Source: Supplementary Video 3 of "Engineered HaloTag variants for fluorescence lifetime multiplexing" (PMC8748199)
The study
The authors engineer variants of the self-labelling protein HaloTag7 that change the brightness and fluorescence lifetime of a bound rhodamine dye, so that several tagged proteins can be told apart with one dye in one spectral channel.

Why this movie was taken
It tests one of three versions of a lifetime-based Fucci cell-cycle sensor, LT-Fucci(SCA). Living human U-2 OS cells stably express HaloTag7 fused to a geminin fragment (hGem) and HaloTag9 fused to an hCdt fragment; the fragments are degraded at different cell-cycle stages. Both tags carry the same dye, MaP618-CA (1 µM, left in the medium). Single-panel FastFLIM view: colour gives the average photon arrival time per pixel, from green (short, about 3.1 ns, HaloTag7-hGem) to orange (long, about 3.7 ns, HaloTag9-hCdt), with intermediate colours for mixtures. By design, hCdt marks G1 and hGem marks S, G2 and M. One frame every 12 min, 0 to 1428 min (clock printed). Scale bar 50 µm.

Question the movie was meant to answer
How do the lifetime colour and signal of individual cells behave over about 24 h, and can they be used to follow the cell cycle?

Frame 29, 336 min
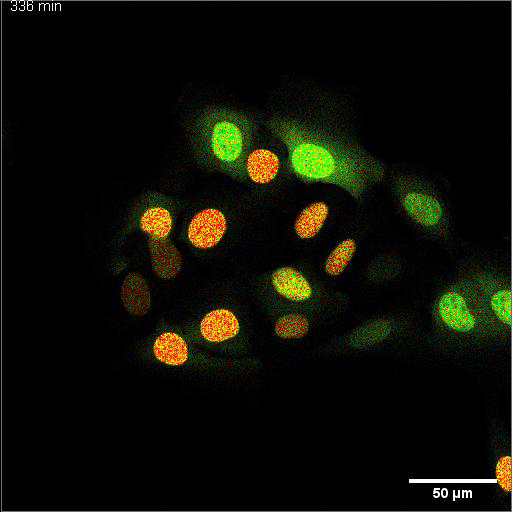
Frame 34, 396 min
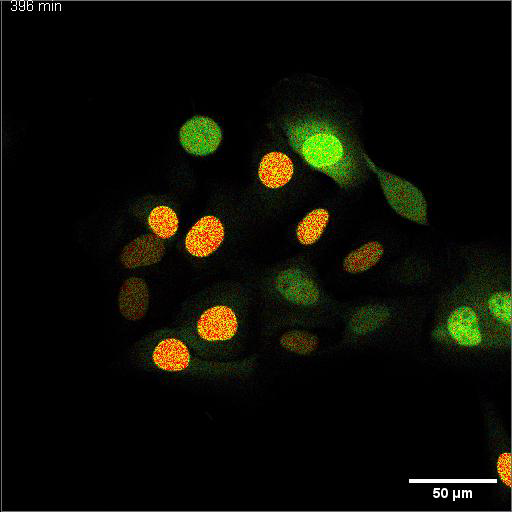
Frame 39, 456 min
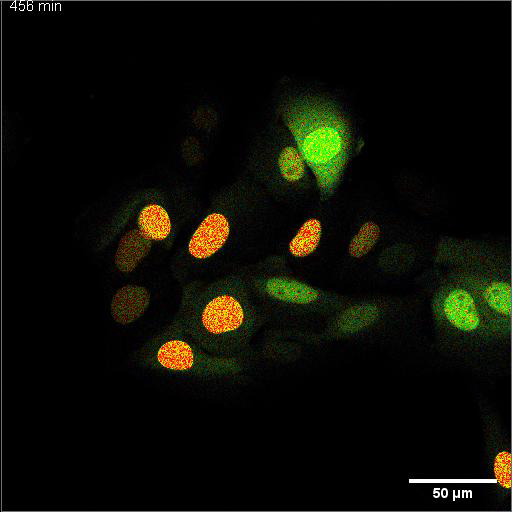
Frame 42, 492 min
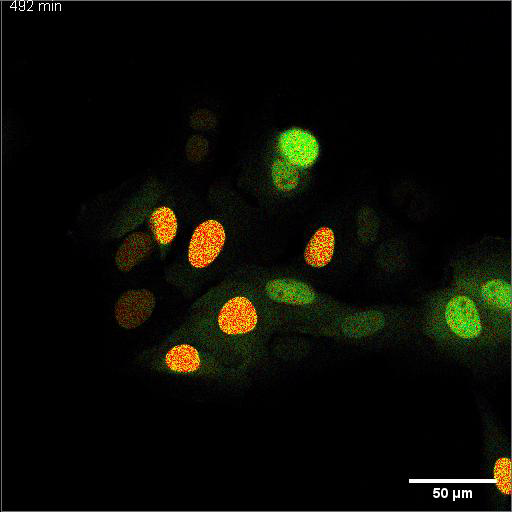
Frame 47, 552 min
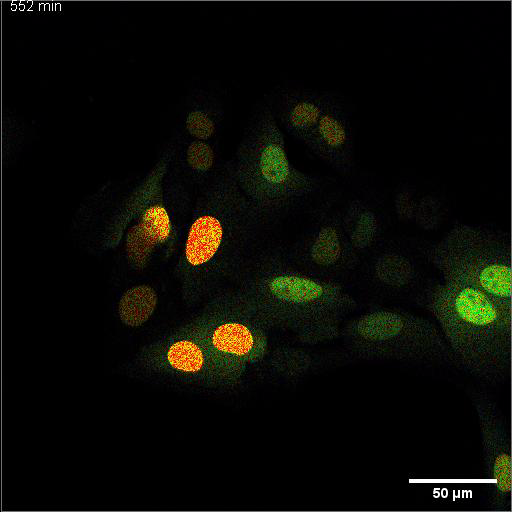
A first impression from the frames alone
Cells that cleared hCdt early stay hGem-positive for 16-18 hours without dividing. Seen: the central cell is short-lifetime by about 360-396 min and the top cell by about 492 min. Both can be followed across the sampled frames to 1428 min as brightening, intact nuclei. That is at least 17 h and 15.5 h without mitosis. The small faint hGem cell below the centre was also short-lifetime early on and divided only near 1080 min. No full-view division is seen after that. Inference: S/G2 is long here, or hCdt is lost well before replication starts, or cells are delayed in G2 by damage or light dose from repeated FLIM. My notes dwelt on variable G1 length and did not compare it with this long second part of the cycle.

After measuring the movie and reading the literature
Two cells stay post-G1 16-18 hours without dividing
Two cells followed through a 24-hour movie switched to the "S/G2" colour early and kept it, growing and brightening, for at least 16 and 18 hours without dividing by the end; three other cells in the same view kept that colour for at least about 14-16 hours and then divided, so a long second half of the cycle is more likely than an arrest, but the cause was not tested.

Fucci sensors split the cycle in two: hCdt (long lifetime, orange) marks G1, hGem (short lifetime, green) marks S, G2 and M. The claim is that two cells which lost hCdt early remained hGem-positive to the end without dividing.

What could not be tested comes first. Naming a cause needs unilluminated cells, longer imaging, a replication marker and damage stains. None exists in these files.

The observation holds for 2 of 2 named cells. The central cell crosses from orange to green at frame 30 (348 min), the top cell at frames 39-40 (456-468 min). The top cell is one automatic track over 120 frames. The central cell passes close to two bright nuclei, but crops follow it without a swap, rounding or daughters. They last at least 18.0 and 16.0 h. Both nuclei enlarge and their hGem signal rises late.

"Without dividing" is a statement about when the movie stops. Of six mitoses seen in cells green at or near the start, three followed long green phases: the faint cell, at least 16.4 h, and two edge cells, at least about 13.8 h. So a green phase this long is compatible with division. The lack of full-view divisions after 1080 min is partly expected, since most visible cells left G1 after about 300 min.

Some counts go against an ordinary reading. None of 10 cells with an observed switch divided before the end, though most had less than 16 h and only two were checked closely. The two cells exceed the three complete intervals measured in the SA movie, about 8, 11.8 and 14.2 h. They exceed published means of about 11.5-14.6 h for S+G2+M in three human lines and the under-15 h green phase of unirradiated HeLa-Fucci cells. With assumed spreads, 18 h is a tail value for one cell. Undivided green cells also occur in both sister movies, including two CA cells green for all 23.8 h, although those sensors time hCdt loss differently.

So this line, or this experiment, may be slow. Light, dye or reporter load remains a serious rival. Early hCdt loss is unlikely, as this hCdt version carries a replication-coupled degron and the switch is abrupt (established knowledge). S and G2 cannot be separated with this sensor.

The paper uses this movie to show that division can be followed (Fig. S37D); what I read gives no phase durations.

Verdict: a real but censored observation, best read as a long, variable S/G2 interval. Arrest is not shown.

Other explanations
1) Lengthening by the experiment (FLIM plus autofocus z-stack every 12 min, 1 uM dye, reporter load), about 0.33. For: intervals exceed published means; undivided green cells occur in 3 of 3 movies. Against: 615 nm excitation; three cells illuminated about 14-18 h still divided; daughters born at about 528 min left G1 at about 720-732 min. Untested: no dark control. 
2) G2 arrest from endogenous damage in some cells, about 0.12. For: lobed nuclei in Video 2; U-2 OS genome instability (established knowledge). Against: A and B look smooth and keep growing. SCA has no separate G2 colour, and damage was not stained. 
3) hCdt lost well before replication, about 0.04. Against: hCdt(1-100)Cy+ carries a replication-coupled degron (established knowledge; construct a check, scheme) and the switch takes about 3-5 frames. Untested: no replication marker. 
4) Identity swap, missed mitosis or display artefact, about 0.01. Against: tracks and crops; divisions elsewhere leave two dim orange daughters that are easily seen.

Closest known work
Nearest, opened in passages: PMC6423720, PCNA-timed phases in RPE, U2OS and H9: S 7.6-10.1 h, G2 3.4-4.0 h, G2 highly variable; aphidicolin lengthens S in U2OS. Same: U2OS, single cells, variable post-G1 time. Differs: separates S from G2; the sum of means is shorter than 16-18 h; U2OS-specific values were not in the passages read. 
PMC4202296 (opened in passages): HeLa-Fucci first green phase under 15 h in unirradiated cells, longer after X-rays by G2 arrest. Same: uses green-phase length. Differs: HeLa, deliberate irradiation. 
Abstracts only: PMC5962532, SiR-Hoechst (a DNA dye) causes damage response and G2 arrest; PMC10620154, light prolongs mitosis. 
Left as new: only that green phases of at least 16-18 h occur in these LT-Fucci movies. Searches found no match in untreated U-2 OS Fucci cells, but they cover titles and abstracts only.

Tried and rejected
Repeated frames: none. Swap of A with its bright neighbours at frames 75-92: rejected by every-frame crops. That the cell dividing at 1080 min was the cell at about (279,310), which left G1 near frame 39: rejected; that cell stays dim and undivided beside it, and the divider was faint green from the start. Ends of automatic tracks as divisions: rejected, many are segmentation losses. A survival curve was not made, because both-sided censoring and unverified tracks would make it falsely precise.

